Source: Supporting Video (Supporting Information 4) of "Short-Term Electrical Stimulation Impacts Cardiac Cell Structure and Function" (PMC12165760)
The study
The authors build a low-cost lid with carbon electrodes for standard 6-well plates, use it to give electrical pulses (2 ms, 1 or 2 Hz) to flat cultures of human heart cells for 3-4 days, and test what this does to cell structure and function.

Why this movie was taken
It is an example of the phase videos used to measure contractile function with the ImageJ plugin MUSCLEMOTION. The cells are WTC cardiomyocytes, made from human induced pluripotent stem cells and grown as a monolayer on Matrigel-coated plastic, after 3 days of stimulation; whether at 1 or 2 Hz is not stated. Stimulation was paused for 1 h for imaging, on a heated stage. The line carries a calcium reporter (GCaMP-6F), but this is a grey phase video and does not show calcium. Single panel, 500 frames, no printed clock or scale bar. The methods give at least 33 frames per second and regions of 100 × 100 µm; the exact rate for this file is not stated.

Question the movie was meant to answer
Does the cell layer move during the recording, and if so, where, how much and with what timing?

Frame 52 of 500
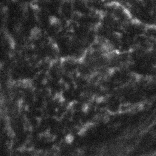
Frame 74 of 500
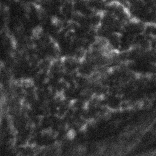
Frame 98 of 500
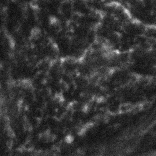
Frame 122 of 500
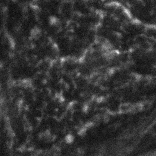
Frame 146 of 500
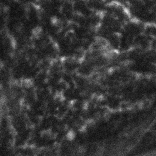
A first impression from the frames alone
The marginal band brightens at onset and dims early, running ahead of the bulk twitch. Seen: at frames 29, 100 and 172 the granule has moved only about 1-3 µm (if the field spans 100 µm), yet the band is already brighter than at rest, clearly so at 29 and 172. At 74, 181, 324 and 431 the granule is still 3-4 µm from rest, but the band is nearly back to its dark resting look. The kymograph below the granule also brightens abruptly at each onset. Inference: the band may be a separate contractile unit, such as one elongated cell or fibre bundle, that shortens and relaxes earlier than its neighbours. That would give one source for two effects the notes leave unexplained: the brief dip of the tissue toward the lower margin at onset, and the sideways pull on the granule that leads both ways. The sheet would then be a tug-of-war between an early edge unit and a later, stronger interior. Rival: brightness follows speed or tilt rather than tension, or the whole field's haze changes.

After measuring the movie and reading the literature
Edge of beating heart-cell sheet brightens early
In all 13 measurable beats of this one heart-cell film, a smooth strip at the lower edge brightened and dimmed about one frame ahead of the neighbouring granule's upward travel, but whether the strip contracts by itself or only looks different as the edge is pulled cannot be told.

A sheet of human stem-cell heart cells beats steadily in this film, once every 35.8 frames. The first reader noticed that a smooth strip at the lower right edge lights up before the neighbouring granule has gone far and darkens while the granule is still well out of place. Both are true. In 13 of 13 measurable beats the strip reaches half of its brightening 0.96 frame before the granule reaches half of its upward travel, and loses half 0.97 frame before the granule is half way back. Brightness elsewhere in the field rises 1.4 to 1.8 frames later, so the lamp or focus is not the cause. The lead is large only against upward motion: against sideways motion it is 0.42 frame on the rise and 0.21 on the fall, absent in 2 of 13 falls.

The strip does not start the beat. The centre of the sheet begins its small downward dip before the strip brightens in 12 of 13 beats, and two other interior points do so in 9 and 10. That goes against the idea that the strip pulls the tissue down. Shortening within the sheet just above the granule accounts for the dip at least as well.

What the brightness reports is undecided. It resembles the early sideways part of the motion more than the late upward part: predicting each beat from the others, sideways displacement alone gives R2 0.959 and upward displacement alone 0.809. This favours a margin that shortens along its length and relaxes early. Yet adding velocity makes the two equal at 0.987, as a passive strip would allow. Brightness also rises before the measured shortening in every beat, and the landmark at the right end gives about 2 to 8 px of shift depending on the template or method. The strip's own shortening could not be tested, because it has no texture to follow and there is no calcium or sarcomere image of this field. I put the active reading at about 40% and the passive one at about 45%.

The five figures and the passages read in the source paper contain nothing on this; the paper reduces each field to one trace. The nearest published result already shows adjacent regions of such sheets on rigid plastic contracting with different timing (PMC9299844). What remains new is a finer-scale, beat-by-beat example in one film. The observation is solid, the mechanism untested and the interest modest.

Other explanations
1. Passive optical response of the edge, through tilt, thickness or viscoelastic stretch (about 45%, at least as likely as the active reading). FOR: upward displacement plus velocity predicts left-out beats with R2 0.987; the left haze also brightens with tissue motion. AGAINST: needs a velocity term, whereas sideways displacement does well without one (0.959). Not excluded.
2. Speed alone: rejected. Speed has two peaks per beat (t about -0.5 and 8), brightness one; r = 0.39.
3. Whole-field haze, lamp or focus change: rejected. Left, interior and upper regions half-rise 1.4-1.8 frames later, and the upper field first darkens.
4. Bright material sliding under a fixed window: unlikely for the first rise, which is diffuse, centred in the band, and kept when the window moves. May contribute later, and the fall time was not confirmed with a fully moving window.
5. Excitation reaching the band first: unlikely. Interior landmarks move first in most beats, and conduction over 100 µm normally takes only milliseconds (established knowledge; not measured here).
6. Saturating brightness curve against upward motion: rejected, since it would make the fall late; the fall is early in 13 of 13. Mild saturation against sideways motion is possible.

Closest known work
NEAREST: PMC9299844 (opened by keyword). Same: in human stem-cell heart monolayers on rigid plastic or glass, start time and duration of contraction differ between adjacent squares despite identical action potentials, and a model attributes complex contraction to unequal cells interacting on a stiff surface. Differs: squares of 100 × 100 µm, the size of this whole field; many samples. Left as new: only the finer scale and the brightness of one marginal strip, in one film, with no established mechanism.
PMC7511828 (opened): motion vectors; contraction order need not follow excitation order, and relaxation begins in a particular area. Differs: millimetre scale.
PMC8886216 (opened): maps of regional lag in beating monolayers. Differs: regions beating partly independently.
PMC5805275 (opened): MUSCLEMOTION; uses pixel-intensity change, heterogeneous contraction area in monolayers, no direction.
PMC13574337 (abstract only): sarcomere heterogeneity within cells.

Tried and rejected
Rejected causes: whole-field brightness or lamp change, speed alone, sliding material for the first rise. Rejected parts of the reader's account: that the band starts first, and that it is the one source of both dip and sideways pull. Weakened on re-test: my claim that brightness and along-margin shortening are nearly one curve; it depends on which landmarks are paired. Not used: per-pixel half-time maps dominated by texture, dense flow inside the smooth band, and small or two-signed point pairs.

